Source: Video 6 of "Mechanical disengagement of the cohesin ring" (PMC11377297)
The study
Cohesin is a ring-shaped protein complex thought to link sister chromatids. The authors use purified fission yeast cohesin, DNA and an optical trap to apply force to individual complexes in a flow cell. There are no cells in this movie.

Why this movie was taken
It belongs to experiments in which cohesin connects two DNAs. A λ-DNA is tethered by its two ends to the glass. Cohesin was loaded on it with its loader and ATP, then given a second DNA, a 7.2 kb double-stranded circular plasmid carrying biotin. A 1 µm streptavidin-coated bead binds the plasmid. The optical trap applies force through the bead; force ramps in this study were run at 0.16 µm/s, perpendicular to the λ-DNA. When DNA and beads were imaged, Sytox Orange was used as the DNA stain. Cohesin carries a different, far-red dye (LD655); the channel shown is not stated. Single greyscale panel; printed clock 00:00 to 00:50 min:s; scale bar 5 µm.

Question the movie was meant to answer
How does a cohesin-mediated connection between two double-stranded DNAs respond when force is applied to one of them?

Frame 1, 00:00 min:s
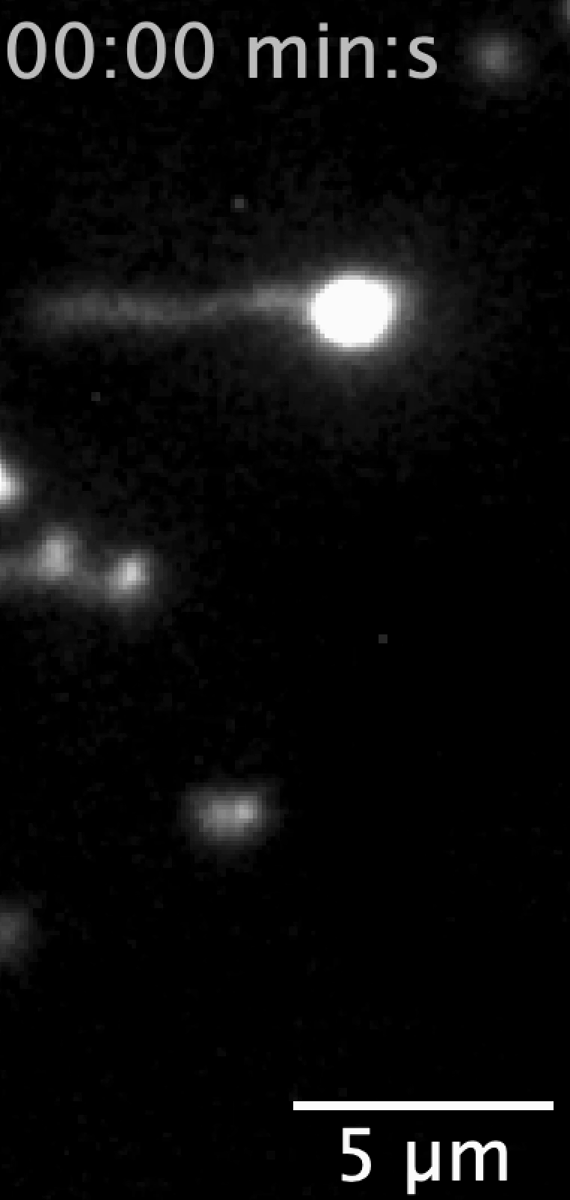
The system is a reconstituted cohesin bridge between two double-stranded DNAs. Cohesin's SMC subunits (Psm1 and Psm3 in fission yeast) and its kleisin, Rad21, form a ring. Its loader and ATP put it onto the λ-DNA, and it then engages a second DNA, here the plasmid held by the bead. In cells, such links are thought to hold sister chromatids together against spindle pull. By drawing the bead away, the trap asks whether the bridge holds, slides along the λ-DNA, or breaks; the λ-DNA could also fail at an anchor.

Now the λ-DNA appears already joined to the bead. A faint continuous strand, most likely Sytox Orange-stained DNA, runs about 5.5 µm and ends at the intense bead. That is far less than λ-DNA's roughly 16 µm contour length, and the strand is somewhat diffuse and gently wavy, so it is probably under little tension. No DNA is visible beyond the bead, so the link may lie near one anchor, or two arms may overlap in the strand; one frame cannot decide. The plasmid and cohesin are not resolved beside the bead's glare, so the bridge is inferred from the assembly, and non-specific sticking to the bead remains possible. The separate spots nearby are probably other DNA molecules, not obviously connected to this one.

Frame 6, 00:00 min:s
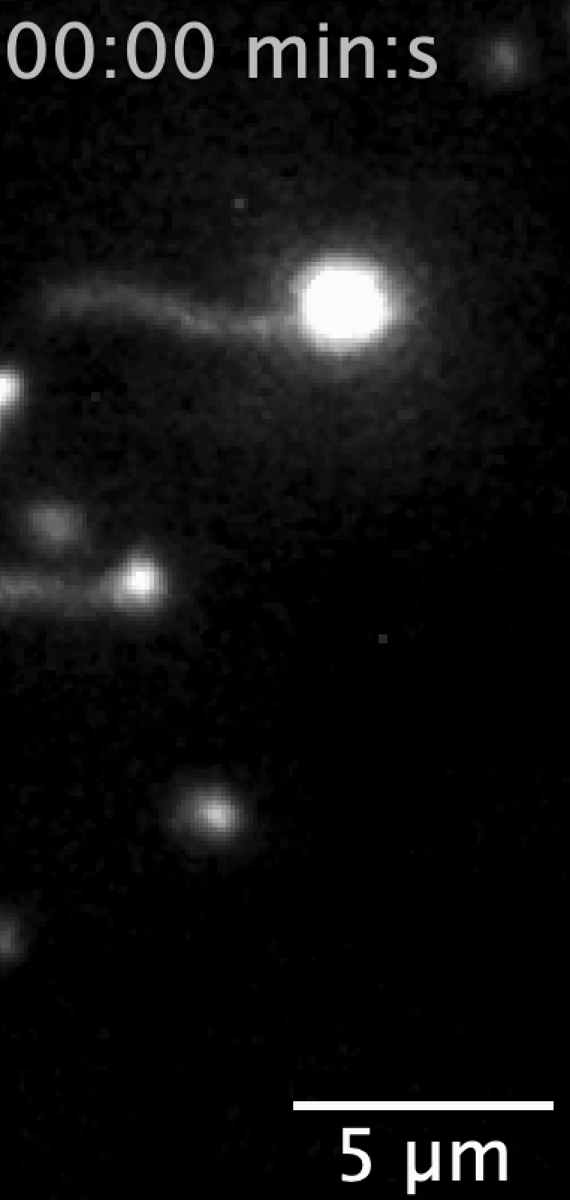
The λ-DNA is still slack and fluctuating thermally, so the link has not yet been put under appreciable load. Within the same clock second, the strand goes from nearly straight to a shallow S-bend, with a sideways swing of roughly half a micrometre. DNA pulled taut would suppress such bends, which supports the earlier reading of low tension.

The strand still runs into the bead, and its far end stays in nearly the same place, as expected if that end is anchored to the glass. The bead shifts only about 0.2 µm, slightly toward that anchor, so this is not a pull. It could be Brownian motion or a small trap or stage adjustment, and the frames do not show whether the trap is holding it.

The neighbouring DNAs also change shape and position, probably through the same thermal motion. Nothing yet tests whether cohesin holds, slides or releases.

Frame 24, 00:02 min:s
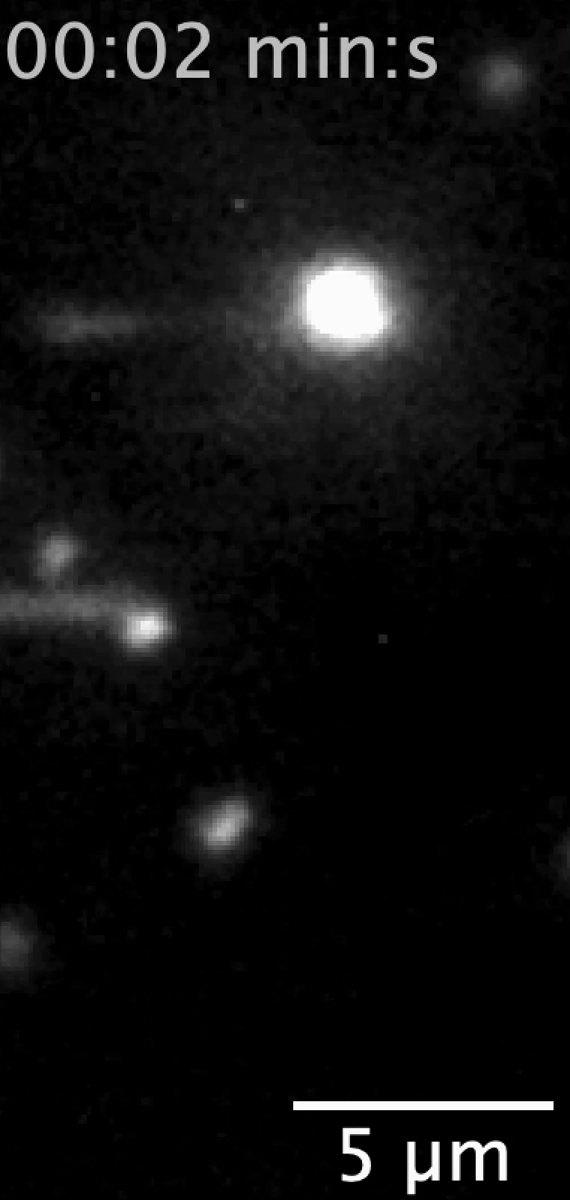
The λ-DNA is still slack and the link to the bead is not yet visibly loaded, although the ramp has probably begun. Over about two seconds the strand goes from an S-bend to nearly straight, then to a deep bow, then to nearly straight again. This back-and-forth is expected of a loosely held polymer driven by thermal motion, perhaps with some flow.

At 00:02 the stretch beside the bead is very dim while the anchor-side stretch remains visible. That DNA has probably swung out of focus or blurred during the exposure; a break or release cannot be excluded until it is seen again.

The bead barely moves, whereas a free 1 µm bead would typically diffuse about a micrometre in this time, so it is confined, by the trap or by sticking to the glass. The λ-DNA's anchored end and most unconnected DNAs meanwhile shift by about 0.2-0.4 µm in one shared direction, across the λ-DNA. For any one molecule that is little more than coil motion, but together it suggests that the stage has started to move, which favours the trap. Slack must be taken up before cohesin feels it.

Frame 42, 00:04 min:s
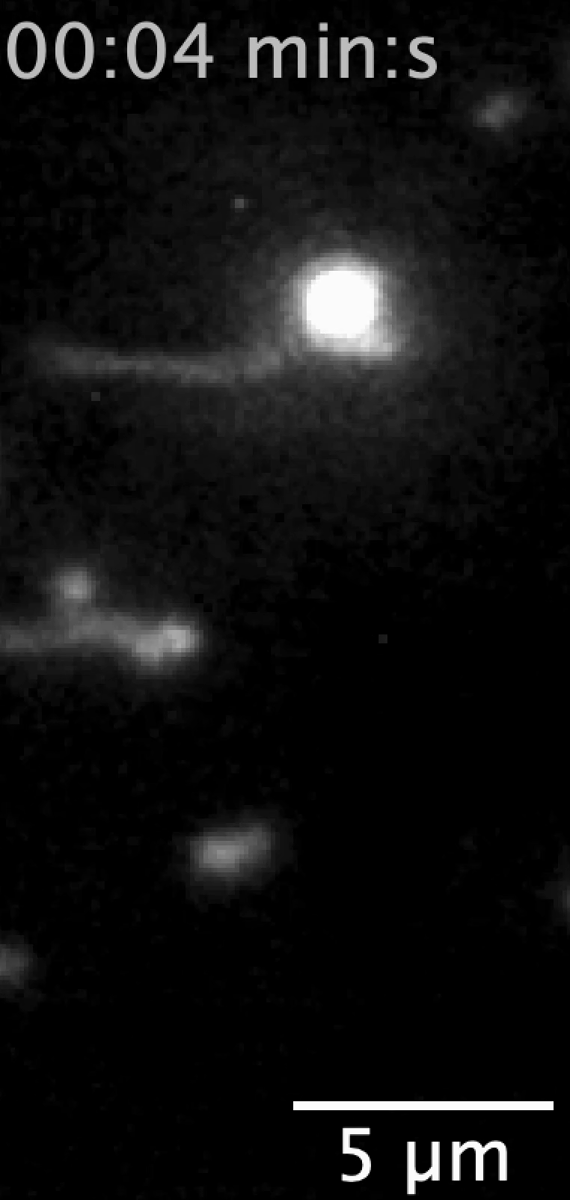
The pull is now clearly under way: the glass-anchored DNAs are moving past a bead that stays put. The λ-DNA's far anchor and the unconnected neighbouring DNAs shift together by about 0.4-0.6 µm in the same direction, roughly across the λ-DNA axis. A bead stuck to glass would have moved with them, so the trap is very probably holding it while the stage moves, which settles the earlier ambiguity. By the printed clock the speed is roughly 0.27 µm/s, somewhat above the study's stated ramp.

The λ-DNA is visible again along most of its length, so the earlier dimming was not a break. It still bends gently and now meets the bead's trailing side, where a small bright extension suggests DNA on the bead's other side, perhaps the second arm or a slack coil near the other anchor.

Load is probably still low, because slack in the λ-DNA and the plasmid must be taken up first. No rupture or sliding of cohesin is evident.

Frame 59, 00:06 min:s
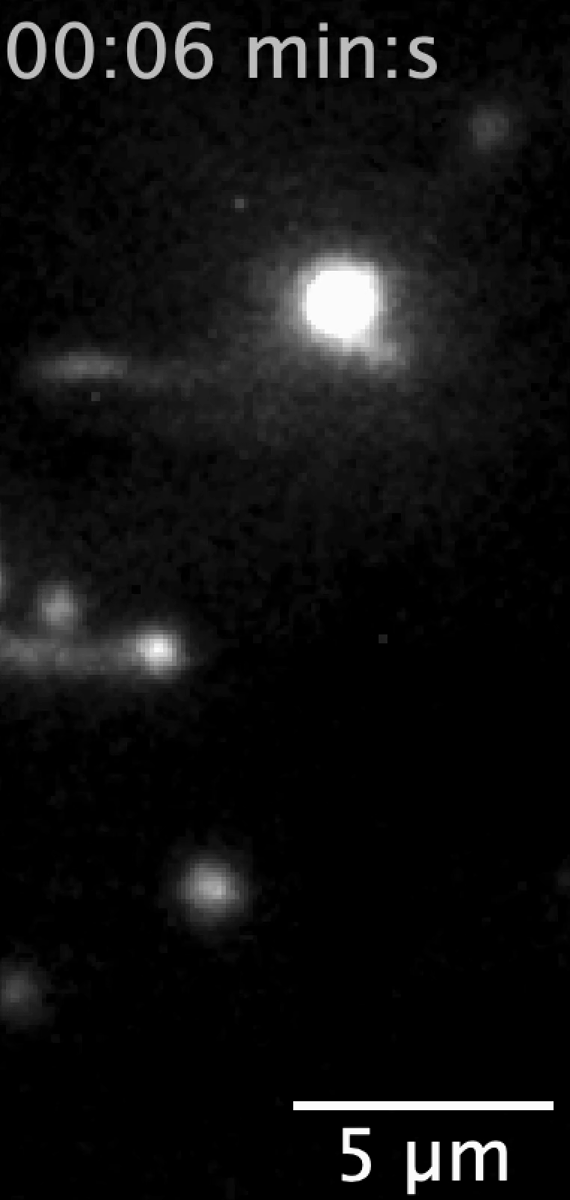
The trap continues to hold the bead while the glass-anchored DNAs move away from it, so the extension ramp is still under way. The λ-DNA's visible anchor and the unconnected DNAs drift roughly another 0.3-0.6 µm in the same direction as before, about 0.27 µm/s by the printed clock and faster than the stated 0.16 µm/s. The neighbouring coils also change shape and shift unevenly, which is thermal motion added to the stage drift.

The λ-DNA is straighter at 00:05, rising in a nearly direct line from its anchor to the bead. By 00:06 its bead-side half fades again. Because a similar dimming recovered earlier, this is better explained by DNA moving out of focus or blurring than by a break, and it implies that slack remains and tension is low.

The small DNA extension on the bead's far side persists and looks slightly more distinct, as expected if a second arm is being drawn out, though the change is near the flicker level. The frames show no clear cohesin rupture or sliding.

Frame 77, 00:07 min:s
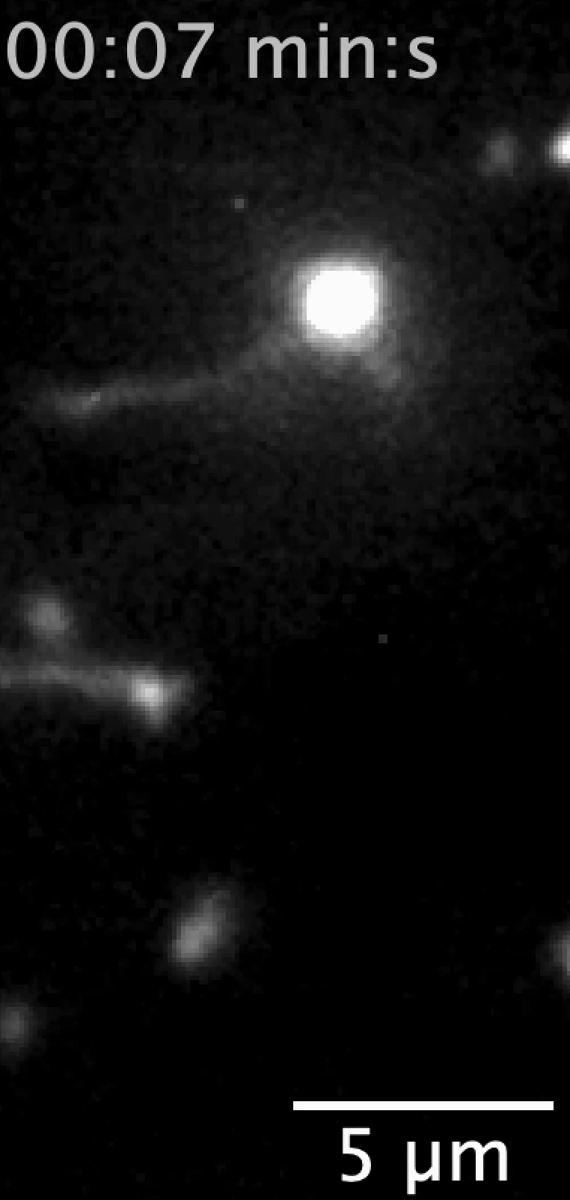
The cohesin-mediated link is still holding as the glass-anchored DNA is drawn further from the trapped bead. The bead stays put, while the λ-DNA's visible anchor and several unconnected neighbours move another 0.5-0.9 µm in the earlier direction. The smaller of these shifts match a stage moving steadily at about 0.27 µm/s; the larger ones add thermal motion of the coils.

The λ-DNA's bead-side stretch becomes visible again, confirming that the last dimming was not a break. The strand straightens, bows, then turns more steeply toward the bead near its end. With the dim extension still slanting away on the bead's far side, the DNA begins to resemble a shallow V with the bead at its apex, as expected when a doubly tethered DNA is pulled sideways at one point. The second arm remains tentative because the extension is faint and its anchor is not resolved.

The continued bowing indicates low tension, and neither rupture nor sliding of cohesin is evident.

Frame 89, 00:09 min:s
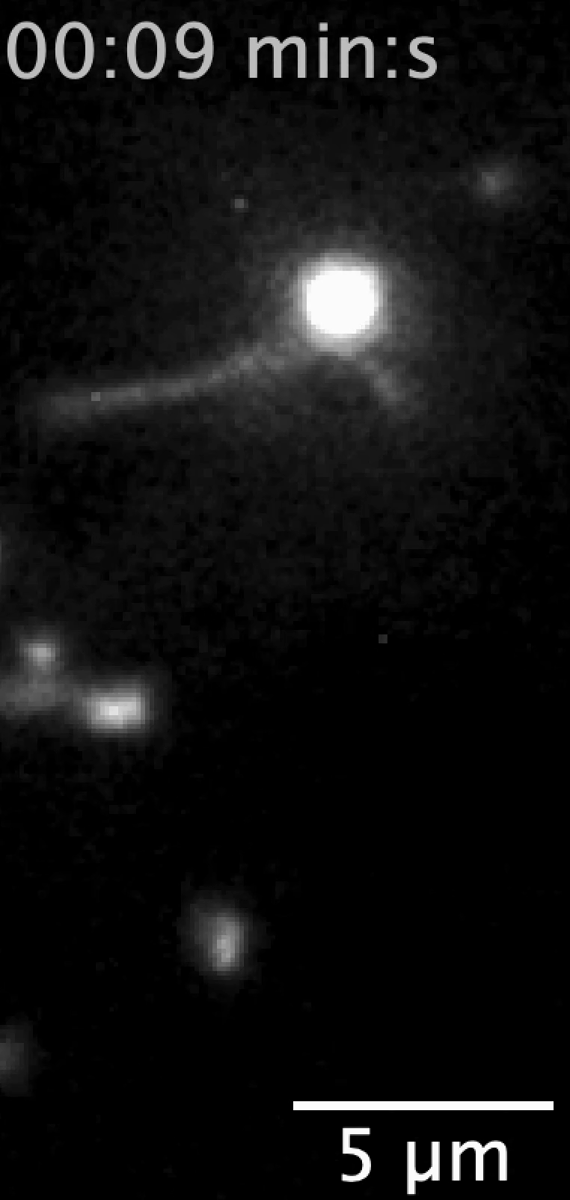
The link to the bead is holding as the λ-DNA is drawn into two arms. The short DNA on the bead's far side is now a distinct strand that persists through this interval and reaches about 2 µm from the bead's centre, so the second arm I called tentative looks real. The other arm runs continuously to its visible anchor, and the two form an uneven V with the bead at its apex. This places the link off-centre, closer to the second anchor.

The visible path is only about 8 µm, roughly half of λ-DNA's contour length, and the longer arm still sags. Slack therefore remains, and the force on cohesin is probably small.

The bead stays trapped while unconnected DNAs shift by up to about 0.6-0.7 µm, mostly in the ramp direction but unevenly, as expected from stage motion plus thermal coil motion. The longer arm shows no clear net length change, so neither sliding nor rupture is evident.

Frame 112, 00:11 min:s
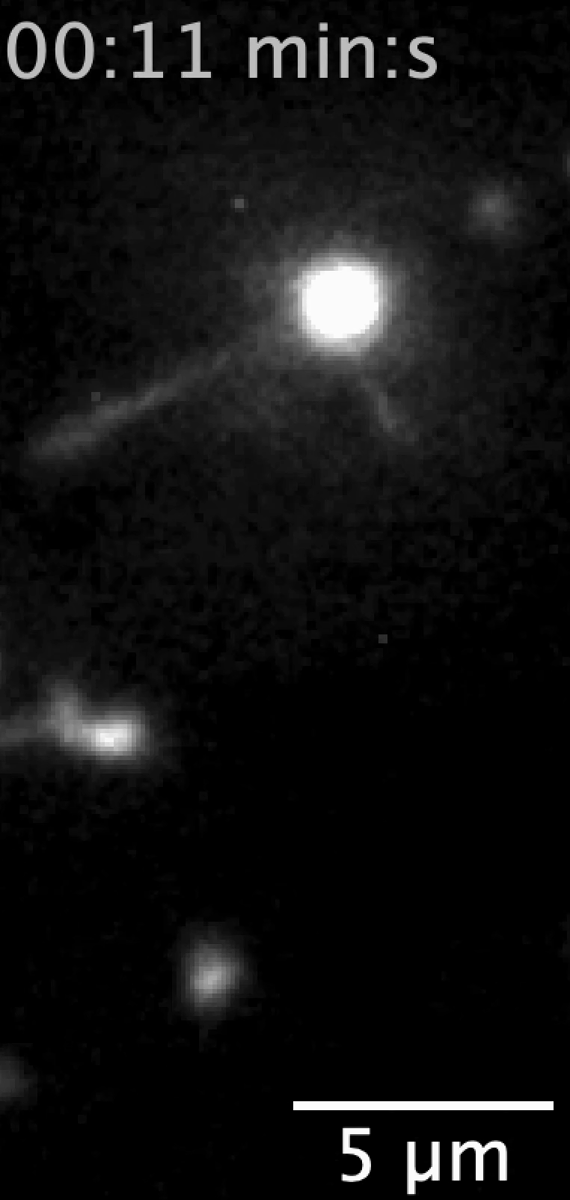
The cohesin-mediated link is still holding as both arms of the λ-DNA are drawn out. The bead stays in the trap while the glass-anchored DNAs move another 0.5-0.7 µm across the λ-DNA axis, in keeping with a stage moving steadily at about 0.27 µm/s by the clock.

The longer arm loses its sag and becomes nearly straight for now, and its anchor-to-bead-centre distance grows from about 6.0 to 6.4 µm. The shorter arm steepens, thins and reaches about 3 µm. The ramp is most simply pulling out coiled slack. With the apex held at the bead, the distance to each anchor sets the length of each arm, so lengthening of both neither shows nor excludes cohesin sliding along the λ-DNA.

Measured to the bead's centre the path is at most about 9.4 µm, under 60% of the contour length. For DNA shared evenly between arms, that implies tension well below a piconewton, so cohesin is engaged but barely challenged.

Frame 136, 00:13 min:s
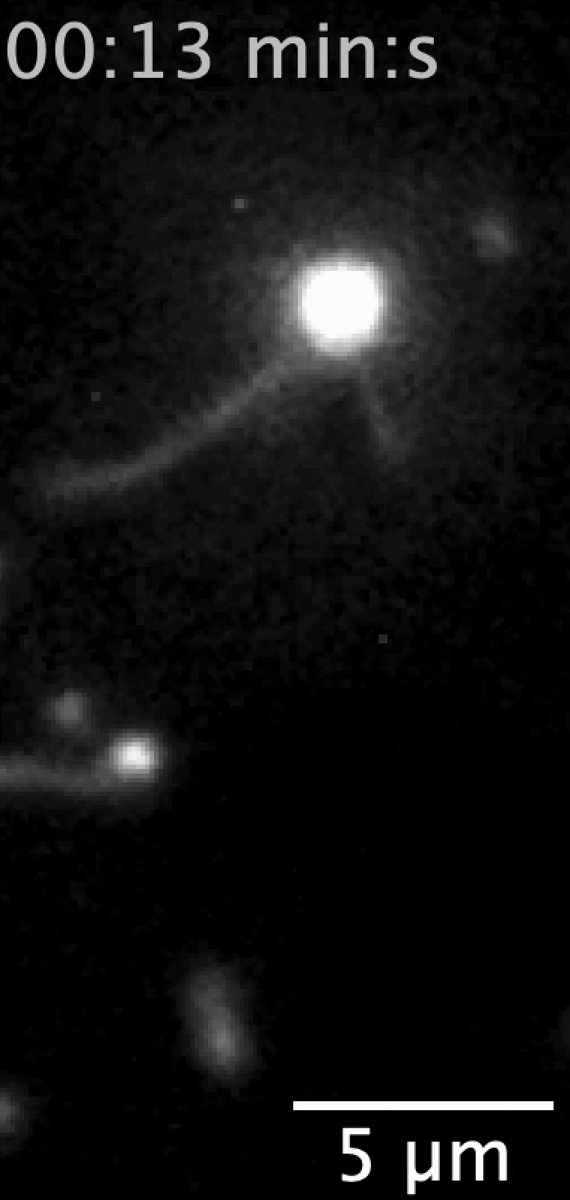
The cohesin-mediated link still holds while the λ-DNA is drawn further into a V, but slack is not yet used up. The trapped bead stays put as most glass-anchored DNAs move another 0.4-0.8 µm in the ramp direction. The separation from bead centre to the visible anchor grows slightly, to about 6.7 µm, and the shorter arm reaches about 3.2 µm.

The longer arm bows, straightens and then sags again, so its straightness at 00:11 was a passing fluctuation rather than sustained tension. Thermal motion can still bend it, as expected with the path at most about 10 of roughly 16 µm.

The shorter arm stays comparatively straight and steepens. It may carry more tension, which could persist if cohesin does not slide freely to equalise the arms. That is only a guess: a short stretch also shows less bending, and some of it is lost in the bead's glare. No rupture is evident, and sliding cannot be read from arm lengths that the bead and anchors fix.

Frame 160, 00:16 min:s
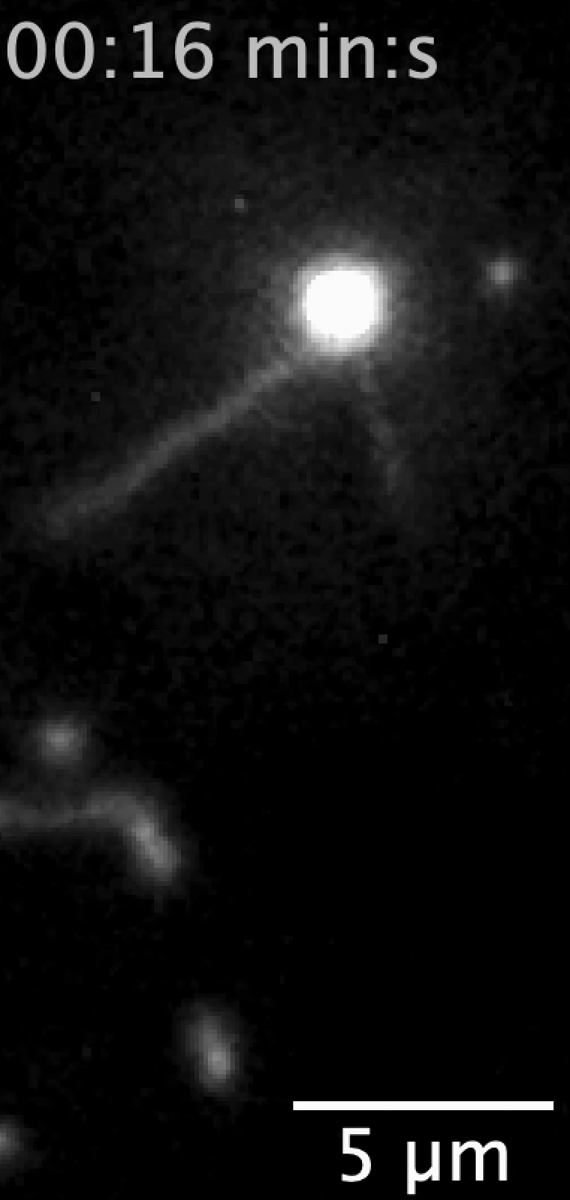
The cohesin-mediated link still holds, and the λ-DNA is beginning to tighten as the ramp uses up slack. The bead stays trapped while the visible anchor and most unconnected DNAs move roughly another 0.7 µm in the ramp direction. The longer arm goes from bowed to S-shaped, then flattens into a thinner, nearly straight line. Unloaded DNA nearby still coils and uncoils, so reduced bending in the bridged molecule probably reflects rising tension, though a single straight moment can also be a fluctuation, as at 00:11.

The longer arm grows from about 6.7 to 7.1 µm and the shorter from just over 3 to about 4 µm, with a faint, uncertain tip. The shorter arm's larger gain needs no sliding of cohesin: it lies closer to the pulling direction, so the same stage movement lengthens it more.

Measured to the bead's centre the path is about 11 µm; measured to where the arms converge beside the bead it is nearer 10 µm, a little over 60% of contour length. Evenly shared, that suggests roughly 0.2 pN, still a mild load, with no visible rupture.

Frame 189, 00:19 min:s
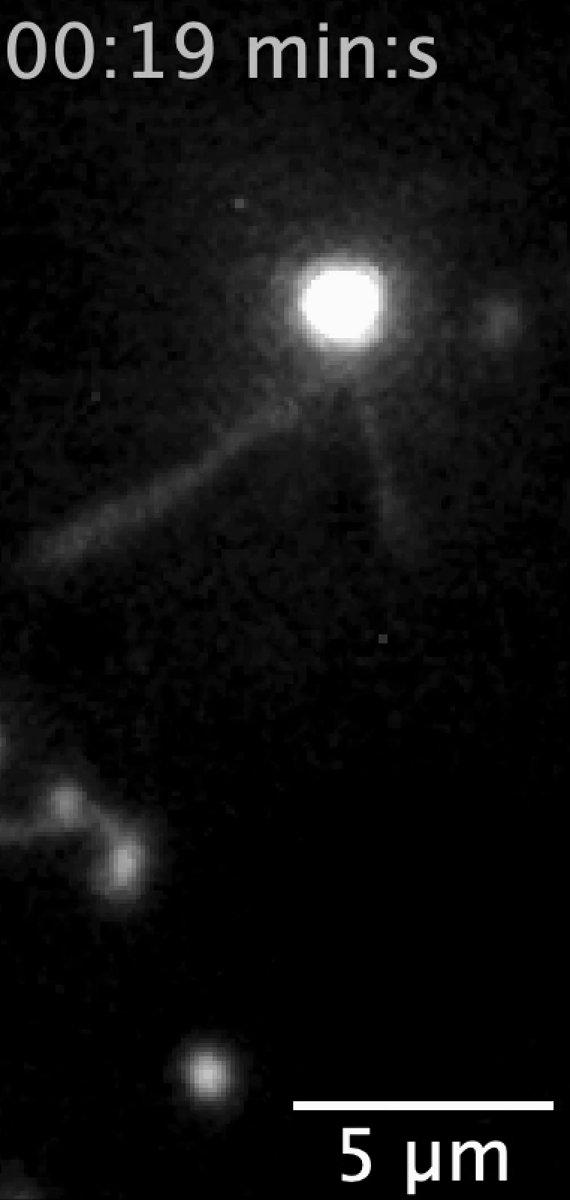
The cohesin-mediated link still holds while the λ-DNA's slack is drawn out further under a mild load. The trapped bead stays put as the visible anchor moves about 0.75 µm further away and unconnected neighbours shift by roughly 0.5-1.2 µm in the same direction. The shorter arm reaches about 4.7 µm from the bead's centre and the longer about 7.5 µm.

The λ-DNA's arms converge about 1 µm from the bead's centre, or some 0.5 µm beyond its surface. A 7.2 kb circle can span at most about 1.2 µm, so a loosely coiled plasmid and cohesin could fit in that gap, but neither is resolved. The gap is no clear sign that the connection is being pulled out, because the longer arm is still bent near the bead and the spot lies in its glare.

Measured to this apex, the λ-DNA spans roughly 10.5 µm, about two-thirds of contour length. The longer arm alternates between bent and straight while the shorter stays straight, so tension is probably a few tenths of a piconewton at most. No arm is lost, and sliding cannot be judged from the arm lengths.

